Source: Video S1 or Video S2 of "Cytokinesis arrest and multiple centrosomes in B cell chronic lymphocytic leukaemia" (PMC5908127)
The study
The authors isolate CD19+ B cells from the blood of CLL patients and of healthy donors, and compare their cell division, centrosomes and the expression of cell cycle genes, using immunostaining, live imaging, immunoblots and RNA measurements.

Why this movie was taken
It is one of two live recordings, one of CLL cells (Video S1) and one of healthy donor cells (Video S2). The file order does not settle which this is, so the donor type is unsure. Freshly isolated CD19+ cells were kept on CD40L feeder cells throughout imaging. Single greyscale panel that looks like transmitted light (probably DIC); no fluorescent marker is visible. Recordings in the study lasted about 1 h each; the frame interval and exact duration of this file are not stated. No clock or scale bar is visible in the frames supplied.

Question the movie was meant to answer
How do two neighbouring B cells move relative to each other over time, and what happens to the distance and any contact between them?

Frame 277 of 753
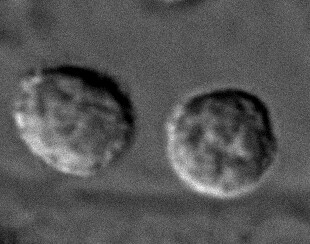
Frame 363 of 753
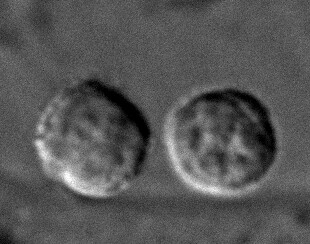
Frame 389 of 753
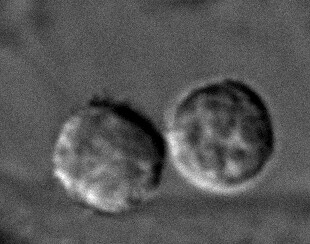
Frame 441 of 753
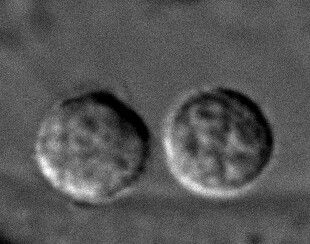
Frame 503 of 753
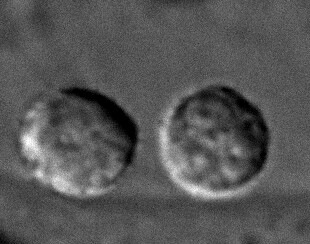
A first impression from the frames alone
Abrupt return to near its earlier position, fast then slow, like an elastic recoil. Seen: the ruffled cell reaches its farthest position around frames 344-349. By 363 it has shifted about half a diameter obliquely back, close to where it sat around frames 145-215. The notes record a further quick slide to about 369, then a slow creep to 389. The smoother cell and the upper-left background mark stay put, so this is not a stage jump. Inference: a decelerating return to an old position resembles relaxation of a stretched link, such as a retraction fibre to the feeder, more than newly directed crawling. No link is resolved. Sudden release with flow, or missing frames, could look the same.

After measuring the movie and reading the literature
One leukaemia cell slides back fast, then slows
In one recording, one leukaemic B cell that had moved away from its neighbour slid back about 6-8 micrometres in roughly 40 seconds, starting abruptly and slowing smoothly; the paper already plots this closing of the gap, and the cause cannot be read from the movie.

A ruffled leukaemic B cell moves away from a smoother neighbour on a feeder layer and then returns. The first reader saw an abrupt, then slow return and suggested elastic recoil. What would settle that cannot be tested here: there are no timestamps or membrane label, and the cell's far edge is outside the frame just before it moves.

The motion itself is real, once, in one of two cells. From frame 353 the cell takes steps of 15.6, 13.3, 12.0, 10.1, 8.9, 5.3, 5.8 and 1.3 px. It covers 71 px in seven steps; the next largest value is 21 px in the same cell and 13 px in its neighbour. Background and neighbour barely move. By the paper's scale and time axis this is about 6-8 um in 39 s, peaking at 13-18 um/min. Internal texture shows that the cell slides without rolling.

Several results go against recoil to a rest position. The cell passes through its old place and ends 21-29 px beyond. A finite-time stop fits better than a pure exponential. The oblique line near its trail was present from the start. I had thought earlier moves shared the slide's axis, but only 4 of 13 other fast steps do, about as many as chance gives.

The cause stays open. Release followed by friction-limited pulling and an ordinary crawling burst are about equally likely (35% each); passive drift is 20%. A simple free spring is unlikely because fluid drag is only about 0.015 pN, so a loose cell would snap back almost at once.

The direction is the one informative detail. All 7 steps of the slide, taken singly, aim past the neighbour's centre by 67-105 px, more than its radius of about 57-60 px. A straight pull from the neighbour is therefore unlikely to have driven this slide. It does not show that no bridge exists, and the paper's fixed-cell images are separate evidence for bridges.

The other movie has no comparable slide in 2 of 2 cells: at most 25.6 px in seven steps, although an imposed 70 px slide is detected. Tracking there is weaker.

Fig 2A of the paper shows this pair and plots the 5.5 to 0 um drop at the same frames. The event is already displayed; only its kinetics and direction are unremarked in the text read. B cells at such speeds are known. I score it low.

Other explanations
1. Crawling or contractile burst, about 35%, level with the best guess. For: peak speed is within the 0-20 um/min reported for B cells, with acceleration/deceleration cycles. Against: round outline, no leading edge or uropod seen, maximal speed at the first step.
2. Passive drift of a briefly loose cell by flow, convection or downhill slip, about 20%. For: tiny forces suffice (weight about 0.2-0.3 pN, drag about 0.015 pN). Against: no rolling; neighbour and background stay put. No free debris close by, so flow is untested.
3. Uneven acquisition, about 5%. One gap would give one large step, not seven graded ones; slowly varying intervals are untested.
4. Pull by a bridge to the neighbour (the paper's framing), about 5%. Against: path 45 deg below horizontal, neighbour at 14 falling to about 0 deg; the fitted line misses the neighbour's centre by 87 px (80-93), radius about 57-60 px; 7 of 7 slide steps individually miss by 67-105 px. A curved or feeder-anchored link is not excluded, and one path does not test whether a bridge exists.
5. Stage jump or tracking artefact, under 1%.

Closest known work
Nearest: PMC5908127 (source, opened): same cell and same drop plotted in Fig 2A. Left as new: only the step-by-step slowing, the absence of rolling, the overshoot and the off-neighbour direction of this one slide.
PMC5895587 (opened at matched passages): B lymphocytes at 0-20 um/min with acceleration/deceleration cycles. Same cell class and speed; no single decelerating slide in the passages read.
PMC4928115 (opened at matched passages): a breaking tether gives a rolling neutrophil a microjump. Same release-then-jump idea; differs in strong flow, visible tethers, sub-second timing.
PMC6414652 (opened at matched passages): adhesion failure and matrix recoil slingshot mesenchymal cells. Differs in cell type, fibrous matrix and imaged fibres.
PMC8833474, PMC3909275: search results only, not opened.

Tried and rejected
Shared axis of slide and earlier moves: dropped; 4 of 13 other fast steps near it, close to chance, and only 2 of 7 other epochs lie within 15 deg. New retraction fibre at upper left: rejected, line present in frames 1-220. Stage shift and rolling: rejected. Constant speed: rejected. Fast disc-tracker steps near 221-235 and 277 not reproduced by texture tracking. Exponential plus drift on 9 points was degenerate. Other-movie run at 409-423 was a tracking fault: the cell does not make it by eye. Literature searches gave no closer case.

